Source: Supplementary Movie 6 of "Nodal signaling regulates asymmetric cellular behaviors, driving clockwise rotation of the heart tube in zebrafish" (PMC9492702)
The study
The authors film heart tube formation in living zebrafish embryos, track single myocardial cells, and test what left-sided Nodal signalling does to cell behaviour and tissue shape.

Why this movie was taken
In a normal embryo the left and right heart primordia fuse and the heart rotates, which may load the two sides differently. Here an s1pr2 morpholino, which impairs movement of the endoderm, was injected at the one- to two-cell stage to prevent fusion, so that each primordium develops separately (cardia bifida). The embryo is Tg(myl7:EGFP-CAAX): membrane-targeted GFP, shown in grey, marks myocardial cells. Coloured dots appear to mark individually tracked cells, as in another figure of the paper; the colours are not explained for this movie. Single panel, volume-rendered confocal stack, dorsal view, anterior up, so the embryo's left is on the left. Recording starts at 19-20 hours post-fertilization, one stack every 10 min; clock (h:min) at upper left, 00:00 to 08:50. No scale bar.

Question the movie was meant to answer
How do the shape and cell arrangement of each separate primordium change over time, and how do the two sides compare?

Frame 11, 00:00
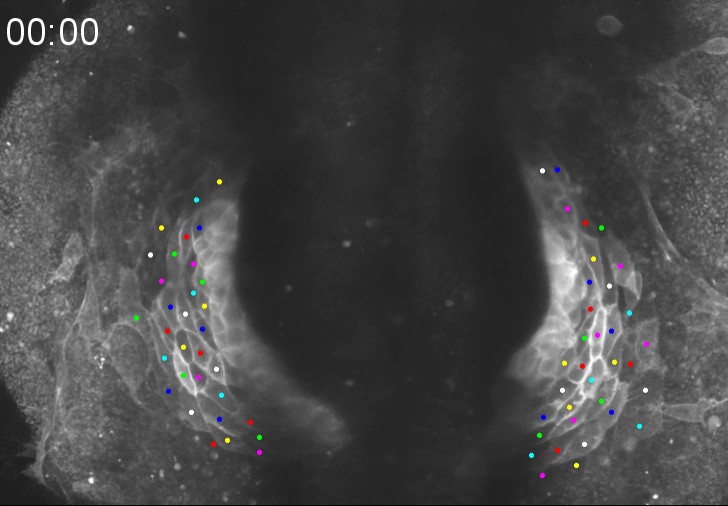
The heart is starting as two separate sheets of myocardial precursors, one on each side of the midline. Normally these epithelial sheets move medially with the anterior endoderm, fuse into a disc, and then rotate and extend into a tube whose atrial end swings left. Left-sided Nodal biases this process, but fusion and rotation also tie the sheets together, so one side may pull on the other. Loss of S1pr2 impairs endoderm movement and strands the primordia laterally. Each side can then reveal what it does without its partner, although the morpholino does not by itself remove the left-right difference in Nodal.

At the start, a wide myl7-negative gap separates the two sheets, consistent with failed convergence. Both already express myl7:EGFP-CAAX and form crescents concave toward the midline, roughly mirror images. Within each, the tracked cells share continuous membrane borders, and many are elongated along the crescent, roughly anterior-posterior. Along the medial edge the tissue is brighter, with a smooth boundary and overlapping outlines, so the sheet is probably thickened or folded down there. The left sheet trails a faint extension toward the posterior midline. Larger, dim cells lie lateral to both sheets; their identity is uncertain. No clear difference in cell arrangement between sides is evident yet.

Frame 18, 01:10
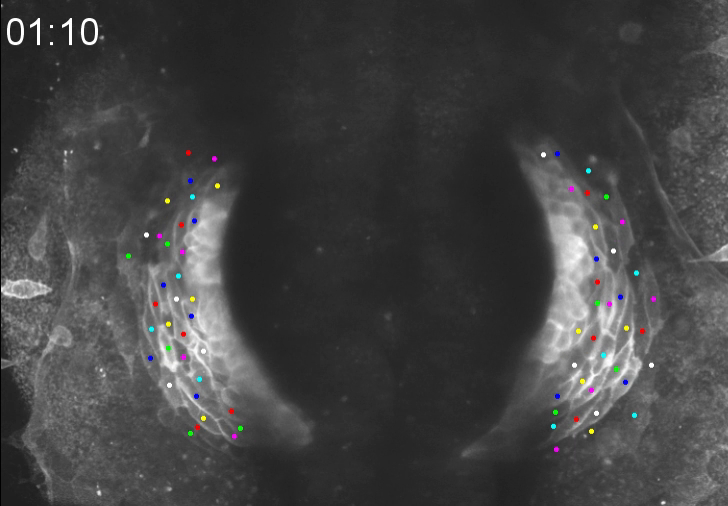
Both primordia are remodelling on their own, mainly by cells shifting anteriorly within an intact epithelium. The left sheet shears strongly: its most lateral tracked cells advance about two and a half times as far as those beside the medial rim, giving it a clockwise turn. The right sheet moves more as a block, its lateral cells advancing only about a quarter further, and the yolk beneath it also shifts anteriorly, so part of that advance is probably shared with its surroundings. The cells still share borders and largely keep their neighbours, which suggests collective movement. Fusion is not under way: both sheets bow outward and the gap at mid-crescent widens by about 5%. The outward movements oppose each other, so simple drift cannot explain them, though growth or bending of surrounding tissue could contribute.

The left posterior extension shortens while a thin one becomes visible on the right, so the earlier one-sided tail was not a lasting left-right difference. The medial rims look brighter, especially on the left, consistent with folding or rising myl7 expression. New tracks, mostly at the anterior margins, probably mark cells becoming detectable.

Beyond the left sheet, isolated cells change shape and position between stacks; they are probably migratory, perhaps early macrophages.

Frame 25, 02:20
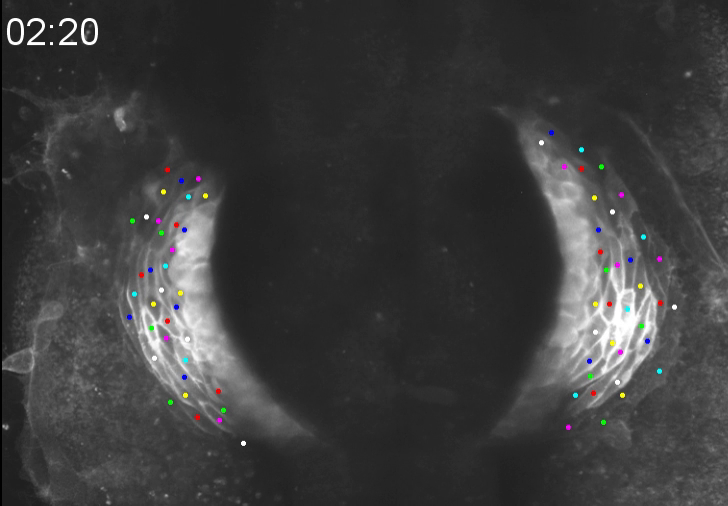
The two isolated primordia now begin to behave differently, although both still remodel as connected sheets. In the left one, lateral cells keep streaming anteriorly while the cells at the anterior tip slip posteriorly and outward, so the anterior end crowds, the sheet starts to shorten and its clockwise turn continues. On the right, nearly all tracked cells advance anteriorly, the posterior ones also moving laterally, and the sheet keeps almost its full length. The yolk beneath the right sheet shifts forward too, so much of that advance may be shared with its surroundings or exaggerated by a slight tilt of the embryo; this does not account for the opposing movements within the left sheet. Without a partner to pull on, those movements probably arise within each side or from its surroundings; Nodal is one candidate for the difference, untested here.

Posterolateral membranes brighten on both sides, most strongly on the right. Spacing between tracked cells there changes little, so rising myl7 expression is more likely than compaction alone, though tissue folding could add signal. The mid-crescent gap still widens.

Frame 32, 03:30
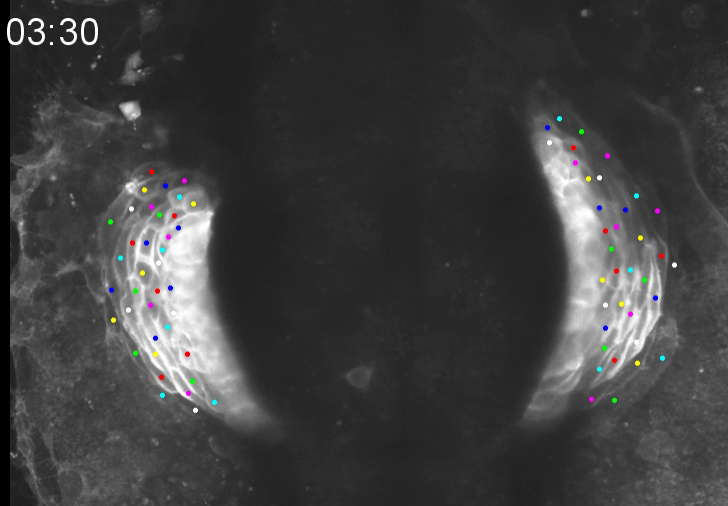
The two primordia are now taking on clearly different shapes. The left sheet converges along its length, its tracked field shortening by about 16%: posterior and lateral cells stream anteriorly and outward while the anterior-tip cells slip laterally and advance little, so tracked cells crowd lengthwise and spread apart across the sheet. Cells therefore probably change shape or rearrange, although most keep their broad neighbourhood. Once the sheet's overall outward shift is allowed for, a clockwise turn persists alongside this compaction.

The right sheet stays long and tapered, its tracked field hardly changing in overall length. Its lateral cells advance about one and a half times as far as its medial ones, and those near the tip sweep medially, so it shears and turns counterclockwise without broadening. Because the halves remain separate, this asymmetry needs no pull from a partner; Nodal or unequal surroundings could cause it.

Myl7:EGFP-CAAX signal now rises most on the left, especially medially, while the right posterolateral patch dims. Greater expression, crowding or folding could contribute. Branched cells beside the left sheet extend processes toward its edge; their identity is unknown.

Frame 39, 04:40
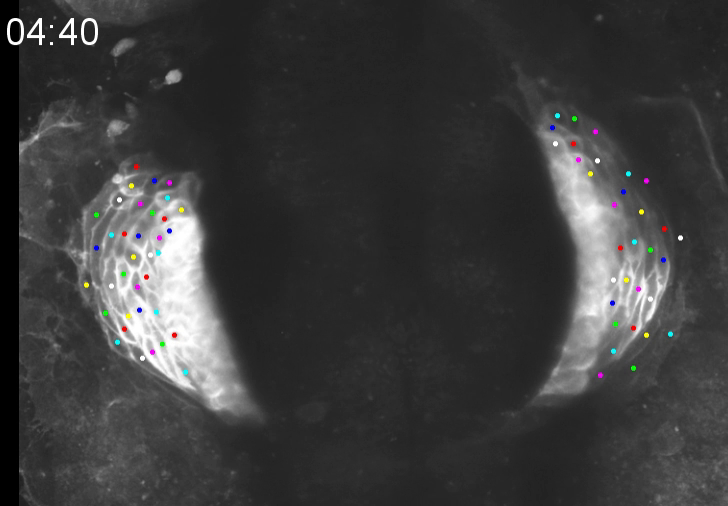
The left primordium is compacting along its length while spreading laterally, mainly because its posterior cells sweep anteriorly and outward. Its tip cells barely advance, so the tracked field becomes about a fifth shorter. Much of this happens abruptly: between 03:50 and 04:00 the posterolateral cells cover more than a third of the distance they travel in this interval, several times their usual step, while the tip, the yolk and the right sheet hardly move. A sudden contraction or release from surrounding tissue could do this; the movie reports no force. Cells in mid-sheet now show broader, more polygonal outlines, which suggests that they relax their lengthwise elongation and perhaps rearrange. The sheet keeps a clockwise turning component.

The right primordium shortens only about 5%. Its lateral cells advance against a nearly stationary tip, whose outer flank shifts medially as the posterior cells shift laterally: a mirror-image turn of similar size, with far less compaction. Turning thus needs no fused partner; Nodal may modulate how strongly each side compacts, which this movie alone cannot test.

Several tracks beside the medial rims end on both sides. Those cells may be joining a fold, or the spreading myl7:EGFP-CAAX glare, strongest on the left, may simply hide them. The gap still widens at mid-crescent.

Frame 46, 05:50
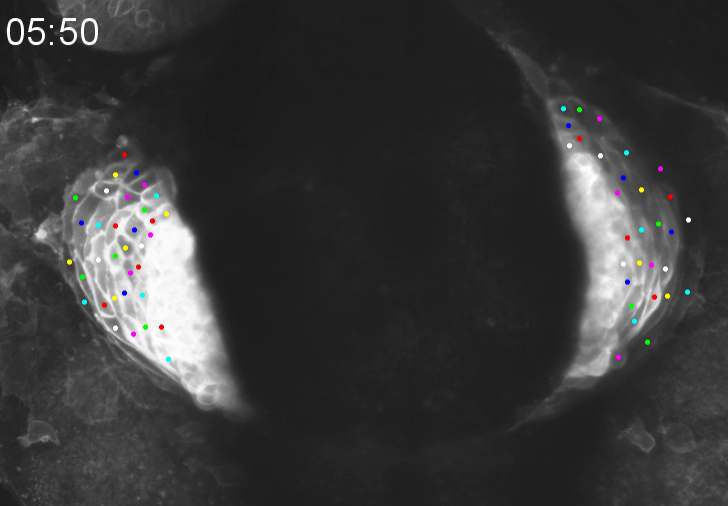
Both isolated primordia keep shearing in roughly mirror-image directions: posterolateral cells sweep anteriorly and outward, while cells near the anteromedial rim hardly advance. The lateral rows therefore compress lengthwise on both sides. The right now compacts about as much as the left, each tracked field losing roughly a tenth of its length. The sheets still differ in overall shape, because the left had already shortened so far. The left is short and broad, with rounder, polygonal cells anteriorly, whereas the right stays long and tapered.

Tracked cells largely keep their neighbours, so cell shape change and gradual shear probably do most of this, with limited rearrangement. The mirror-image movement needs no pull from a fused partner; Nodal could still tune it.

The myl7:EGFP-CAAX signal rises along both medial rims, still more on the left, and further tracks end beside them, leaving folding versus glare unresolved. From about 05:10 rounded cells bulge from the left sheet's posterior end. The mid-crescent gap widens again, so fusion remains blocked.

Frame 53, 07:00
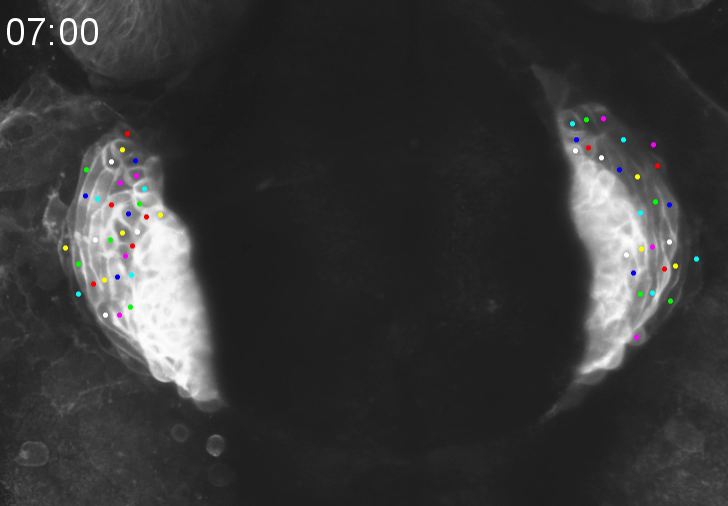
Both isolated primordia keep turning in mirror image, and the right now remodels at least as strongly as the left. On the right, posterolateral cells sweep anteriorly and outward, anterolateral cells turn medially, and medial tip cells slip backward. This circulation is counterclockwise seen dorsally, and it shortens the tracked field as posterior cells approach the tip.

On the left, anterolateral cells advance and swing medially while anteromedial cells barely advance and drift outward. The anterior end narrows and lengthens, so "short and broad" no longer describes it. Flank cells there look long and slender, and neighbours mostly stay together, which favours cell shape change and shear over extensive rearrangement. Part of the inward swing comes late, as the eyes also shift in view, so slight tilt may exaggerate it.

Small, closely packed outlines now show within both bright medial rims, supporting crowding or folding there; more tracks end beside them. The primordia remain unfused, so both turns proceed without a partner; any Nodal contribution is untested.

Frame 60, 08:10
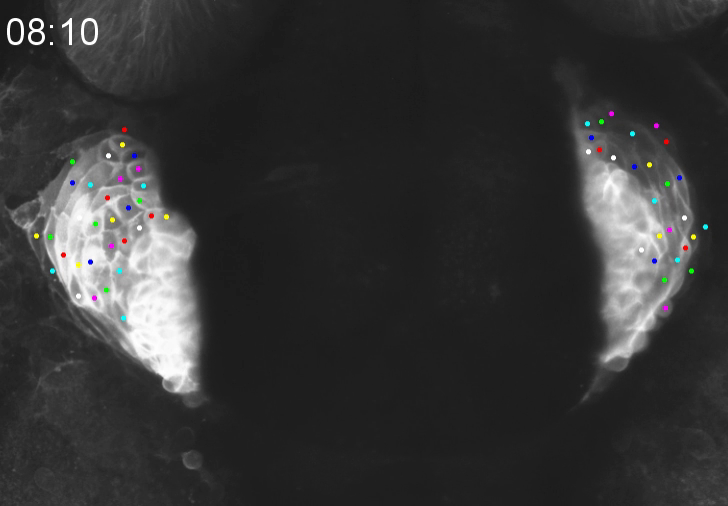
The two isolated primordia still turn in mirror image, but they now change shape differently. The left sheet mainly spreads laterally: from about 07:30 its lateral cells move quickly outward and somewhat anteriorly, while tip and medial cells hardly shift, so the tracked field widens by roughly a third and shortens only slightly. Mid-sheet cells look broader and polygonal, and some once-adjacent tracked cells separate, with unmarked outlines between them. Cell flattening probably combines with limited rearrangement or with unfolding that exposes hidden cells. The anterior flank moves outward again, so the taper I described at 07:00 was transient or partly tilt.

On the right, posterolateral cells sweep anteriorly and outward toward a tip that barely advances, shortening the field without widening it.

Both medial rims now resolve into small, rounded, crowded cells as saturation eases, supporting thickening or folding. The gap remains, so neither remodelling pattern requires fusion; Nodal's role in the difference stays untested.

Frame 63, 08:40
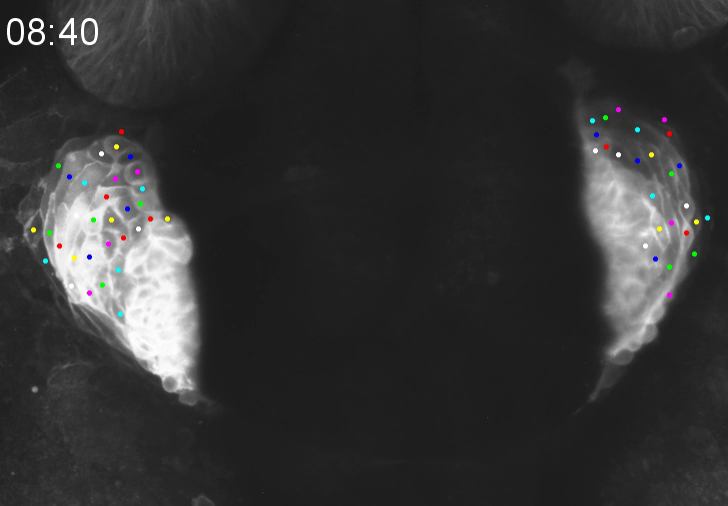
Both isolated primordia keep compressing lengthwise as their posterolateral cells drive anteriorly towards slower tips. The right flank cells move further, advancing several times as far as cells near the medial rim, so they close on the tip and the sheet shears with little widening; yet each tracked field shortens by a similar 5% or so. On the left, posterolateral cells move anteriorly and outward while medial cells stay almost still, and the anterior flank slides outward, blunting that end. Both tips now drift slightly outward, so "turning" overstates this interval; shear with compaction fits better. The eyes shift posteriorly as the flanks advance, so whole-embryo drift does not explain the movement.

Most tracked neighbours stay together, favouring cell shape change. Rounded cells bead along the right posterolateral edge. At least one has been tracked at that margin since 00:00, so it belongs to the sheet rather than arriving late; compression may be crowding such cells out of plane. The right medial outlines blur again, leaving folding there unconfirmed. The midline gap barely changes: after almost nine hours, each side reshapes without fusion, and differently, consistent with but not proof of intrinsic left-right cues.

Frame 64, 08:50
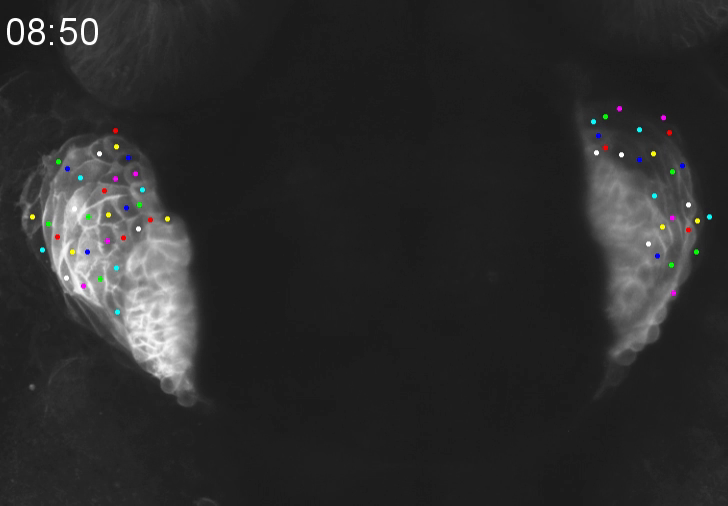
In the final ten minutes the left primordium shears faster than the right, the opposite of the pace at 08:40; a single ten-minute step cannot show that either side now leads. Its outermost tracked cells move anteriorly, posterolateral ones move anteriorly and outward, mid-sheet cells shift less, and those beside the medial rim barely move. The eye and the rounded cells at the posterior end stay nearly still, which argues against embryo drift. On the right, most tracked cells shift slightly outward, with small anterior steps along the flank.

The left movement grades smoothly between neighbours, so cells probably slide and deform together: slender along the flank, polygonal in mid-sheet. Dimming also affects the eye, so it does not indicate myl7 loss, but it exposes tightly packed outlines in the left posteromedial mass, many drawn out mediolaterally and short along the embryo's axis. This strengthens crowding or folding there; the right remains blurred.

The midline gap hardly changes. Each half has compacted and sheared without fusion, along different paths, the left further than the right; whether Nodal causes that difference remains untested.

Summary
Myocardial primordia normally move medially, fuse and rotate into a tube. Here, impaired endoderm movement left two separate epithelial sheets, each reshaping without its partner. At 00:00 both were slender, roughly mirror-image crescents of elongated cells. By 01:10 lateral cells were outpacing medial ones, strongly on the left and slightly on the right; the resulting turn, clockwise on the left and counterclockwise on the right, continued on both sides for most of the movie. From about 02:20 the sides diverged. The left converged early: its tracked field lost about 40% of its starting length by 04:10, partly in one abrupt step at 04:00, when the right had lost about 4%. By 05:50 the left was compact and broad, with polygonal cells anteriorly, while the right stayed long and tapered. Later the left narrowed (07:00), then spread laterally (08:10), whereas the right shortened steadily without widening. Most close neighbours stayed together, though about a third of nearest-neighbour links changed on each side, so rearrangement added to shape change and shear. The medial rims brightened, then resolved into small crowded cells, clearest on the left at 08:50, suggesting thickening or folding. The sheets never fused, and the mid-crescent gap widened by roughly a third, mostly before 06:00.

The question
The movie answers this largely. Both primordia shorten lengthwise through graded, mirror-image shear, so this remodelling does not require fusion. They differ in timing and extent. The left ends at about 46% of its starting length and becomes short and broad, its slender rows giving way to polygonal mid-sheet cells; the right ends at about 67%, shortens mostly after 04:00, and stays narrow. Compare 00:00, 02:20, 04:10, 05:50 and 08:50. The asymmetry therefore does not need the mechanical load of heart rotation. In the paper's companion embryo, in which the left-sided Nodal ligand spaw was knocked down as well, the left sheet scarcely shortens by 04:40; that fits a Nodal requirement. In normal hearts Nodal raises the speed of left-sided cells (PMC12539208). Neighbour exchange is less clear: tracks begin and end, medial signal hides cells, and tilt or curvature distorts a projected sheet. One embryo cannot show that the asymmetry is reproducible, and this movie by itself does not test Nodal.

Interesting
1. Rounded cells appear at the posterior ends, on the left by about 05:10 and along the right edge by 07:00. At least one on the right had been tracked at the sheet's margin from the start, and rounded, bulging cells also crowd one end of the normal heart in the paper's first movie, so they are probably ordinary myocardium rounding up rather than dying or arriving cells. Extrusion is not excluded. Test with a caspase reporter, a nuclear marker and backward tracking.

2. Cells in the medial rim end up small and crowded beside broader, flatter lateral cells. This may reflect a fold or early ventricular versus atrial regions, since ventricular precursors lie medially in normal embryos (PMC12539208). The contrast is convincing on the left, less so on the right. Test with optical cross-sections, polarity markers and chamber-specific myosin staining.

3. The primordia bow away from the midline instead of merely stalling. Surrounding growth may push them, or the sheets may curve actively. Widening is clear, its cause unknown. The abrupt step of the left posterolateral cells at 04:00 hints at stored tension. Track endoderm and neighbouring mesoderm together, cut tissue beside one primordium by laser, and compare other bifida models.

